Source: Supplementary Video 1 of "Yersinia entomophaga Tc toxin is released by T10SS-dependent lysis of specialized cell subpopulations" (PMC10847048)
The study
The authors ask how this Gram-negative bacterium exports YenTc, a very large Tc toxin, using genome editing, proteomics, light microscopy and cryo-electron tomography.

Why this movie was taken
It follows live cells of the Ara-RoeA strain, in which the native promoter of roeA, a putative transcription factor gene, is replaced by arabinose-inducible elements. The caption calls the cells pH-induced; elsewhere in the study cells grown in acidified medium have their pH raised, typically to 8.0. The text also cites this movie when describing an Ara-RoeA YenA1-sfGFP strain, so it is unsure whether the tag is present. The view is a single greyscale panel that looks like phase contrast, with no fluorescence colour; routine imaging used a glass slide at ×20. A clock is printed at top left, running from 00:00:00:00 to 00:00:07:24; its units are not stated (possibly days:hours:minutes:seconds). A scale bar is at bottom right, length not given.

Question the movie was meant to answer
How do the shape, appearance and arrangement of the cells change over time after the pH stimulus, if at all, and how similar is the timing between cells?

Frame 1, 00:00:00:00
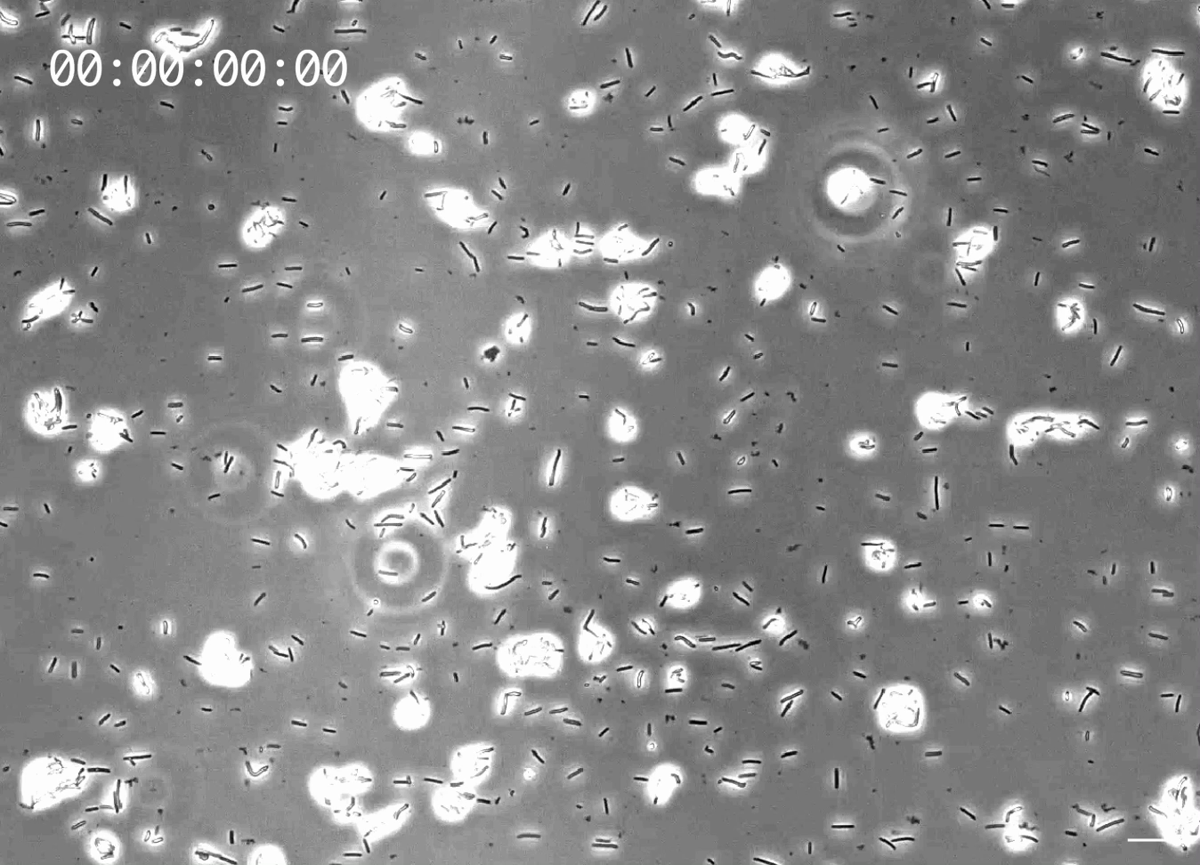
Yersinia entomophaga cells lie scattered singly, in end-to-end pairs probably left by recent division, and in crowded clumps. Each is a Gram-negative rod: a cytoplasm packed with protein and ribosomes, enclosed by an inner membrane, a thin peptidoglycan wall and an outer membrane. YenTc poses an export problem, because an assembled Tc toxin is far larger than the pores most secretion systems use. Cells might pass it through a dedicated machine or open their envelope, perhaps with phage-like lysis proteins; this frame cannot tell which. In this strain arabinose, rather than the native promoter, controls roeA, so the putative regulator can be switched on across the population. If RoeA drives export genes, many cells could be primed together, and the rise in pH would test whether they then act together.

At the start, most isolated cells are intact by appearance: they are phase-dark, straight and sharp-edged, as expected when the envelope still holds a dense cytoplasm. A few rods, mainly in or beside clumps, already look pale with a dark outline. They may have lost contents, but halos from crowded or out-of-focus neighbours can mimic this, so the isolated dark rods are the safer baseline. Toxin and RoeA levels are not visible here.

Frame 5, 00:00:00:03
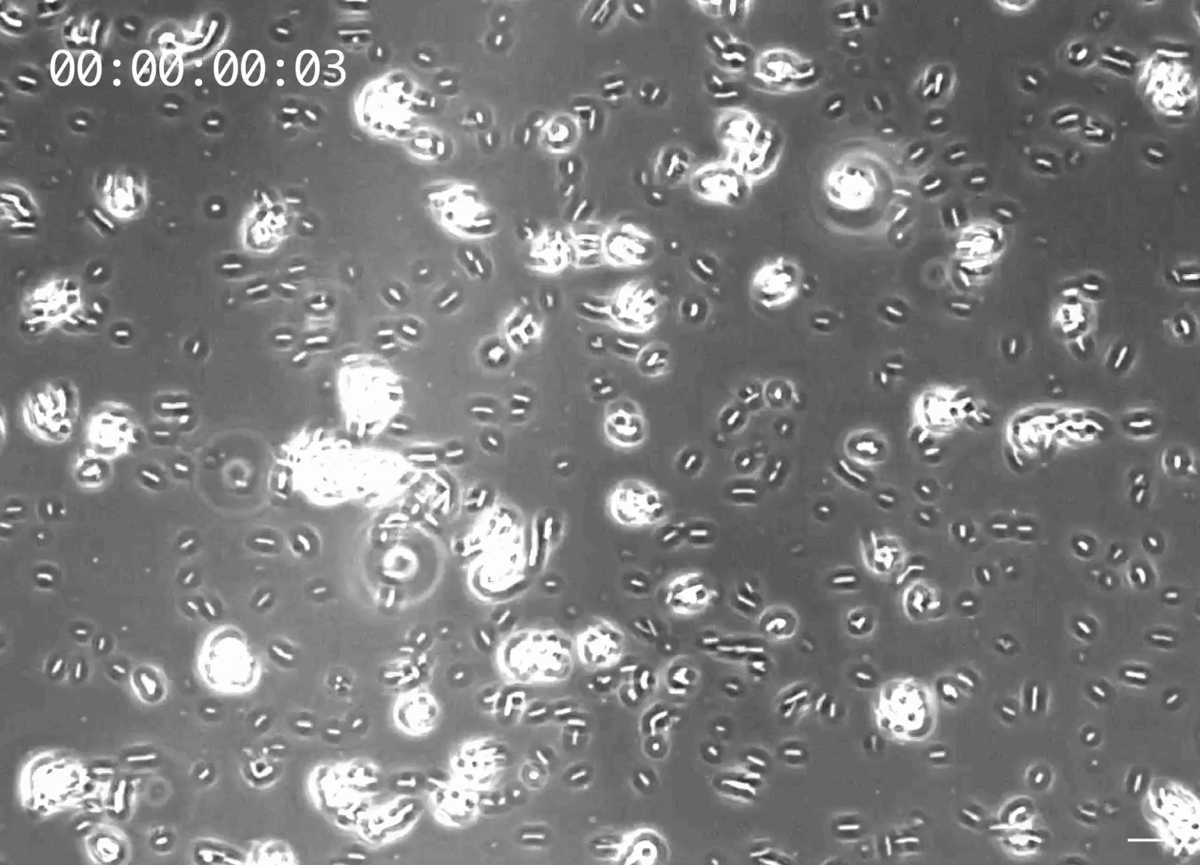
The Yersinia cells show no convincing envelope opening in this interval. Up to the last step, isolated rods stay dense and straight, with no wave of fading ghosts, so raised pH and roeA induction have not yet produced visible mass lysis. Export machinery could still be accumulating, but that is a guess this contrast cannot test.

Loose rods shift and reorient between frames while the clumps hold their places. Swimming, Brownian motion or flow could all move them. Beside one central clump, a long rod peels off the edge and drifts away, with a shorter rod, probably one that was also at the clump's edge, briefly lying alongside it. Some cells are therefore held only loosely by their clump; no cell division is needed to explain the pair.

At the last step nearly every rod becomes bright-centred with a dark surround, as does the dark debris particle. Because non-cellular material reverses too, this is a focus change, not synchronous lysis; the cells' persisting strong contrast also argues against widespread emptying.

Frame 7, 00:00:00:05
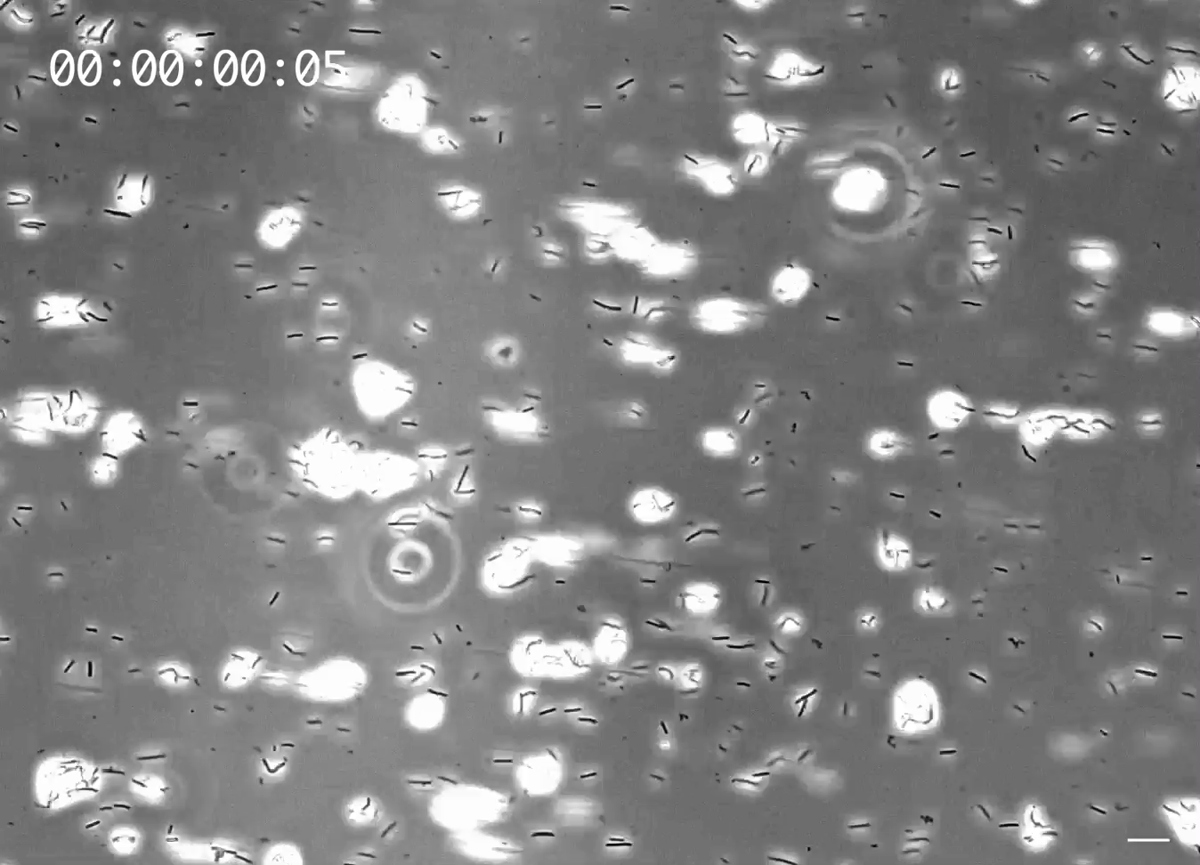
The Yersinia cells still hold their contents: back in focus, nearly all isolated rods are dark, narrow and sharp-edged. A cell that had lysed would lose its dense protein and ribosomes and could not turn dark again, so this supports the earlier reading that the bright centres were a focus effect. No pH-triggered envelope opening is visible yet, although RoeA-driven changes inside the cells could be under way unseen.

The main change is mechanical. Several clumps are smeared along one shared axis and some seem to have shifted by more than their own width, while others barely move, so the earlier statement that clumps hold their places no longer applies to all of them. The shared direction suggests fluid flow, perhaps with slide movement, rather than swimming. The mobile clumps are probably loosely attached or suspended above the focal plane. Their bright glare cannot be read as lysis. Some rods meet at an angle, possibly daughters still joined at their poles.

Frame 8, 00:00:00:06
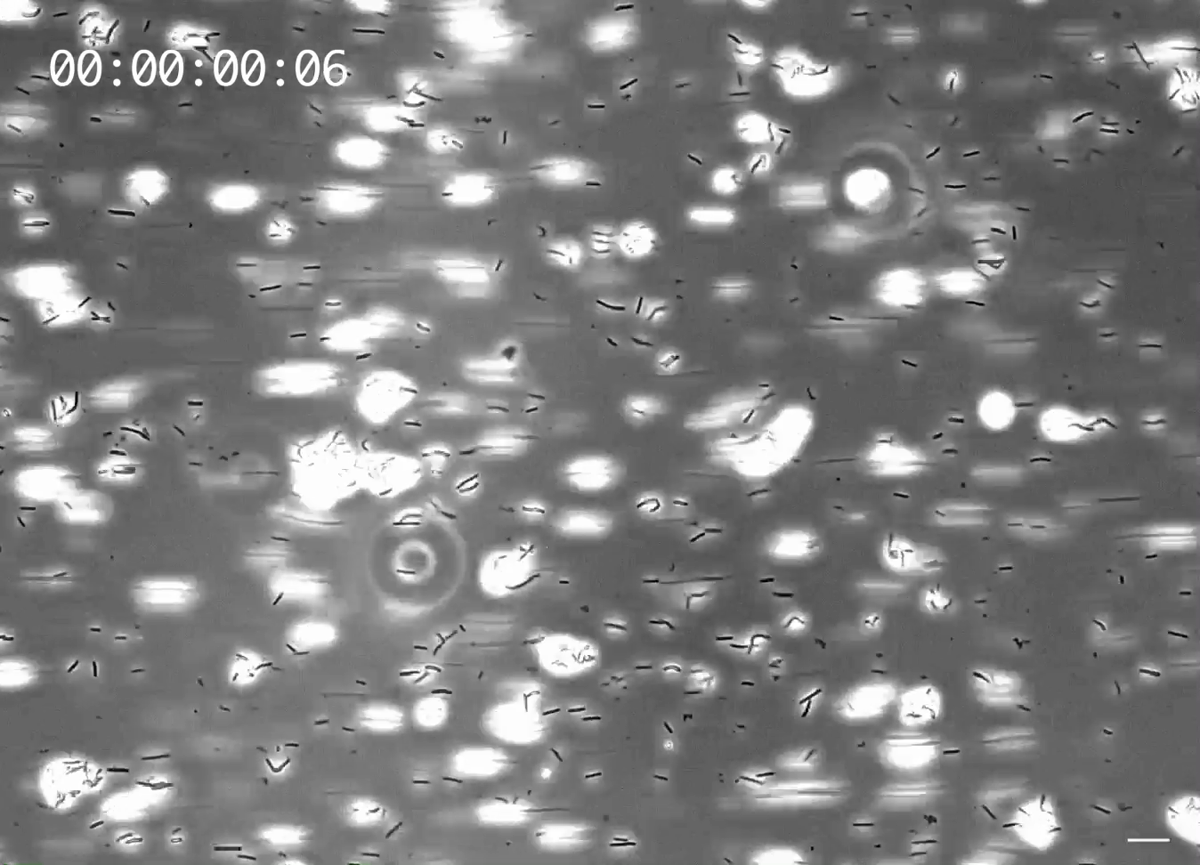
The Yersinia cells now form two populations: rods held to the surface, and clumps and loose cells carried past them. A curved rod, its upright neighbour and a bent pair keep the same arrangement, as do many other rods. Meanwhile, several clumps have gone and others, including a large curved one, have appeared, with clumps and some single rods drawn into streaks along the shared axis. Because the fixed rods barely move, flow in the medium explains this better than the slide movement suggested earlier. The rods are probably held by surface adhesins or close contact with the glass, which this contrast cannot distinguish.

Where clumps have cleared, the rods left behind are dark and sharp-edged, so the glare over them was not lysis. The attached cells are the ones to follow, and they show no widespread loss of contents or rounding. Any envelope response to raised pH is still not visible, while the extra clumps may simply have drifted in.

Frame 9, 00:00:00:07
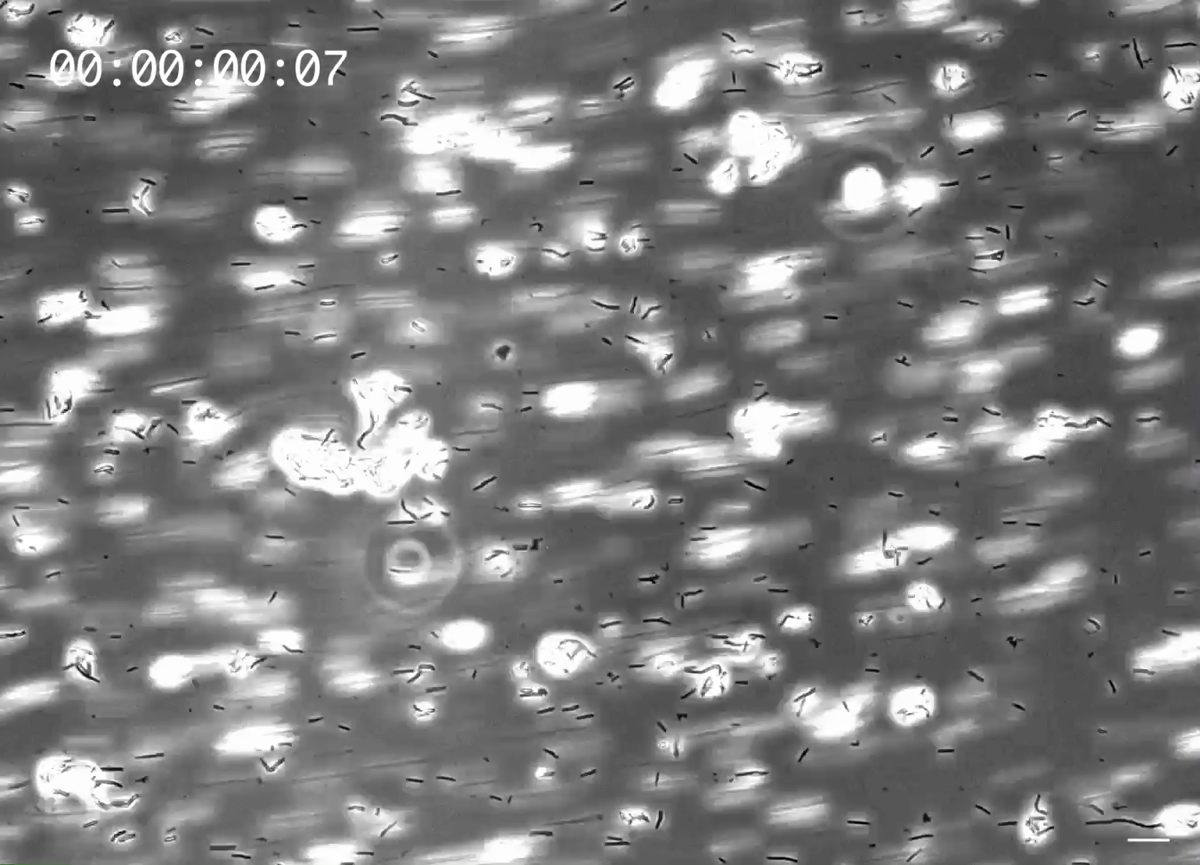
Flow keeps sorting the Yersinia cells by how firmly they are held, and there is still no shared envelope response. The curved rod, its upright neighbour and the bent pair keep their arrangement, while drifting clumps leave streaks that now tilt slightly, so the current has turned a little. The largest aggregate has become lobed, with a bent chain or long cell along one arm. Drag is probably reshaping it, and it may have caught passing clumps; division need not be involved. Cell-cell adhesins or a sticky matrix could hold it together, but neither is visible.

Most attached rods remain dark and sharp-edged, so they have probably kept their cytoplasm. A few haloed rods now look pale-centred, including one below the middle of the field that was darker before. This could be early loss of contents, but slight lifting out of focus would look the same, so whether they stay pale matters.

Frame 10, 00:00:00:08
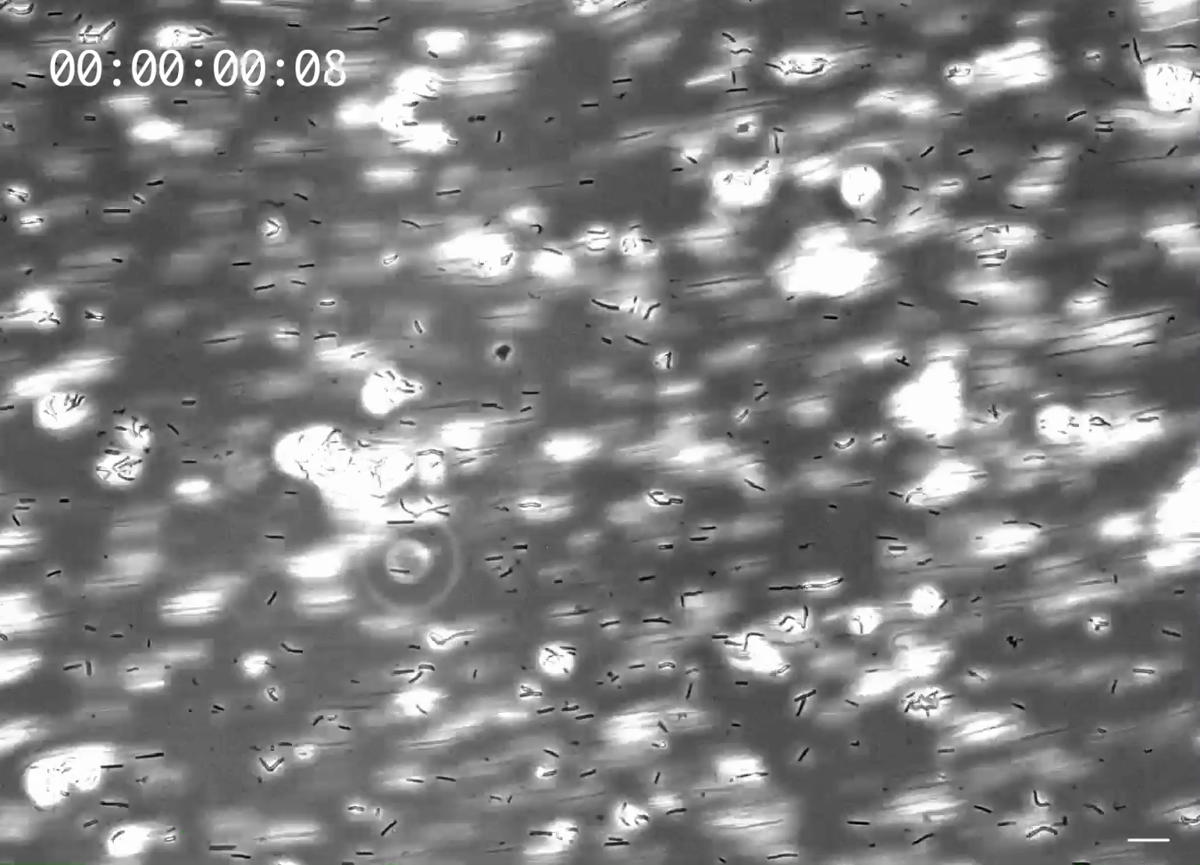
The Yersinia clumps are coming apart and being replaced under flow, while the attached cells show no shared envelope response. The largest aggregate has lost its bent upper arm, leaving a compact mass with a separate round clump beside it. Its cells therefore cohere only weakly, or drag exceeded whatever links them. Elsewhere, several bright clumps have shrunk to a few sharp, dark rods, as though loosely held upper cells washed away from better-anchored ones. Large new masses have drifted in, so clump size is not a measure of growth here.

Attachment is not permanent either: an upright rod and its angled neighbours in the right half have given way to two rods lying along the flow. The curved rod and bent pair still hold. Most attached rods remain dark, so probably full. Right of centre, where a single dark rod lay before, a long chain is now dark at one end and pale-centred with a bright outline at the other. The pale part has probably just been carried in and lodged against the attached rod, so the two need not be sisters; partial loss of contents, a lifted end or an optically thick cell could each make it pale.

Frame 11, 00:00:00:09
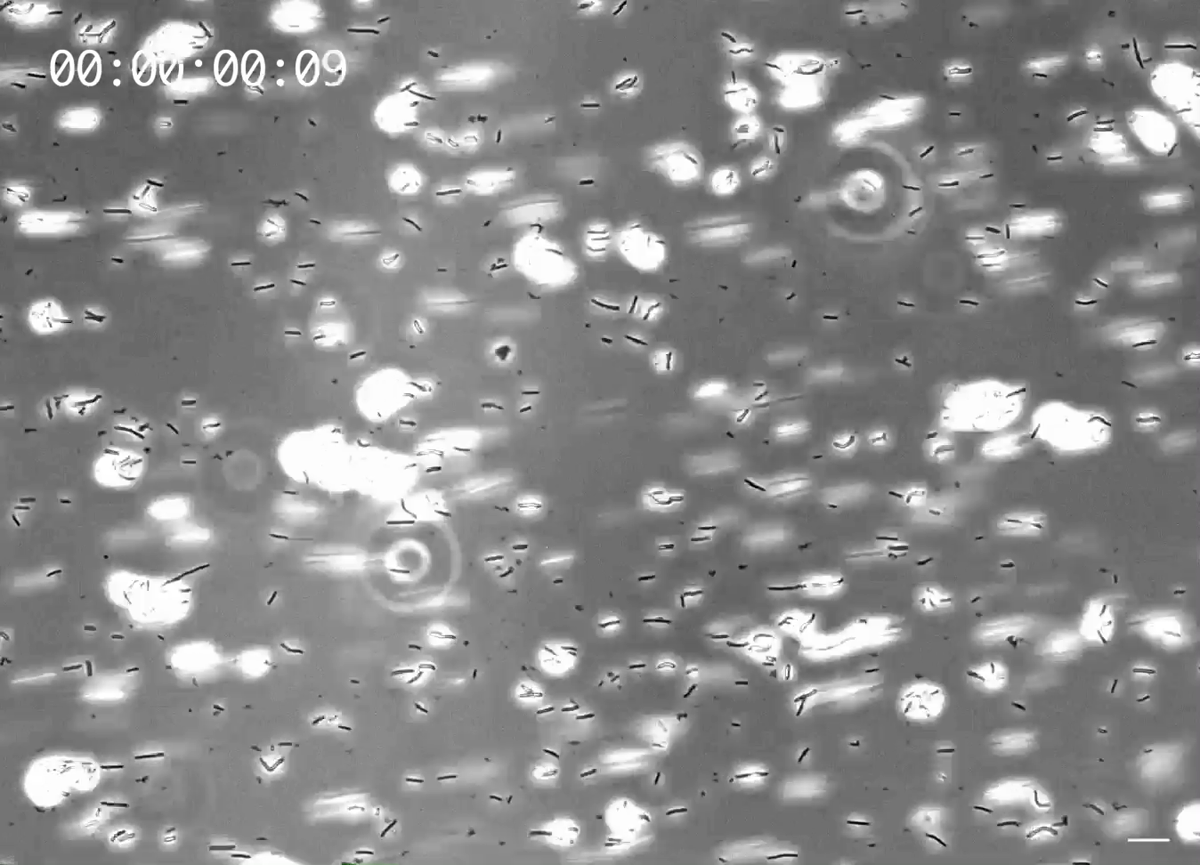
The current carrying loose Yersinia cells has probably slowed, and still no shared envelope response appears. Fewer clumps are smeared, their streaks are shorter and closer to level, and more aggregates have sharp outlines with single rods visible at their edges. Slower flow would let clumps settle or lodge against attached cells, although fewer may simply be in suspension. To the right, the earlier irregular masses have given way to two compact clumps, and a large mass at the edge has gone. The largest aggregate and its round companion have held, so some contacts resist this drag.

The curved rod and its small bent neighbour stay put, as do several isolated rods around them, and most remain dark and sharp-edged, hence probably full. The long chain still has one dark end and one pale-centred, haloed end. Its persistence makes a brief lift less likely, but a steadily tilted end or partial loss of contents would both fit.

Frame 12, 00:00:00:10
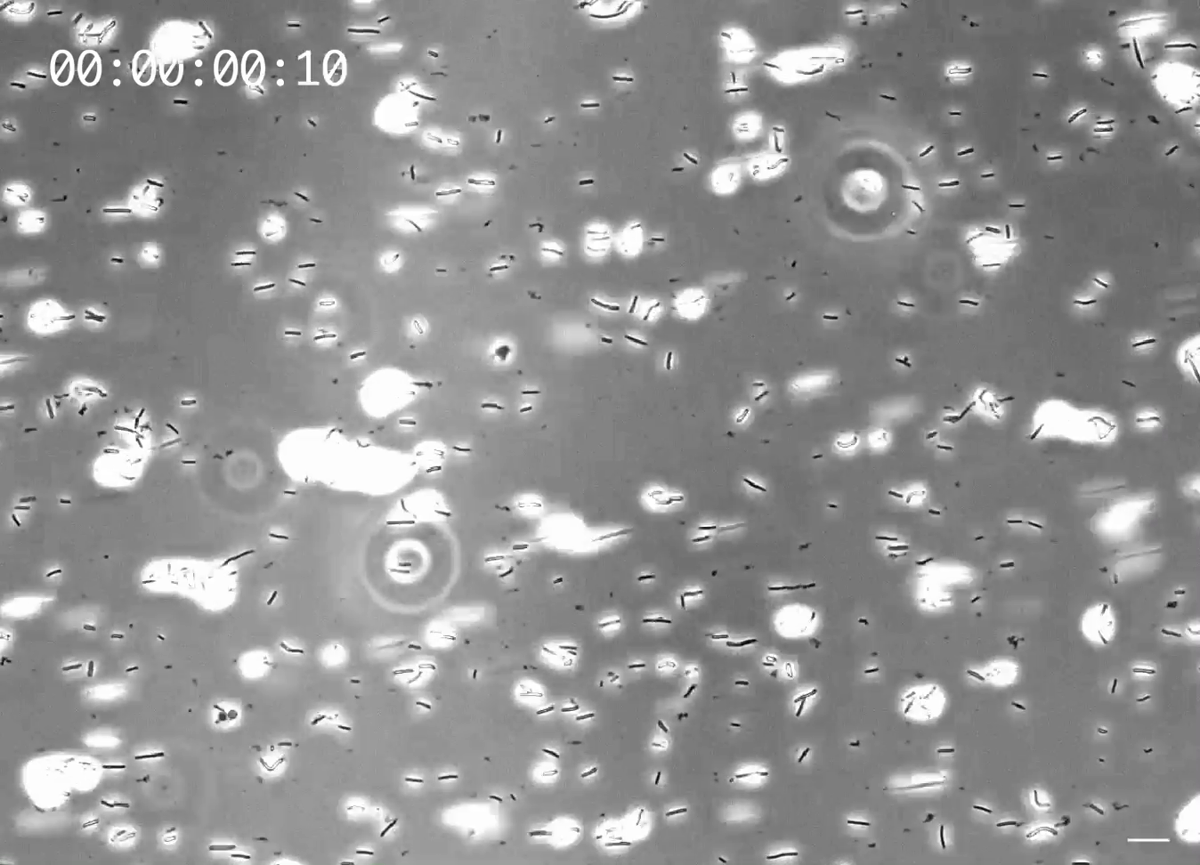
Fewer loose Yersinia cells are passing over the attached layer: many streaks have gone, exposing a sparse field of anchored rods, although a few smears show that flow continues. With the suspended cells largely cleared, slower flow is only one explanation for the shorter streaks noted earlier. Of the two compact clumps to the right, one has shrunk to a few angled rods while its neighbour held, and the elongated mass below them has gone. Their cells were probably stripped away by drag, because empty envelopes would likely remain if they had lysed in place.

The long chain right of centre has changed in a single step. Its pale, brightly haloed end is gone, and a shorter, thin, dark tail without a halo now extends from the straight rod. The pale cell may have lost its contents and shrunk to a limp envelope, or broken away and left a thinner piece behind; one step cannot separate these. Most other rods remain dark and straight, without a shared envelope response. The curved rod and a few others look paler inside, but slight lifting or defocus could explain this.

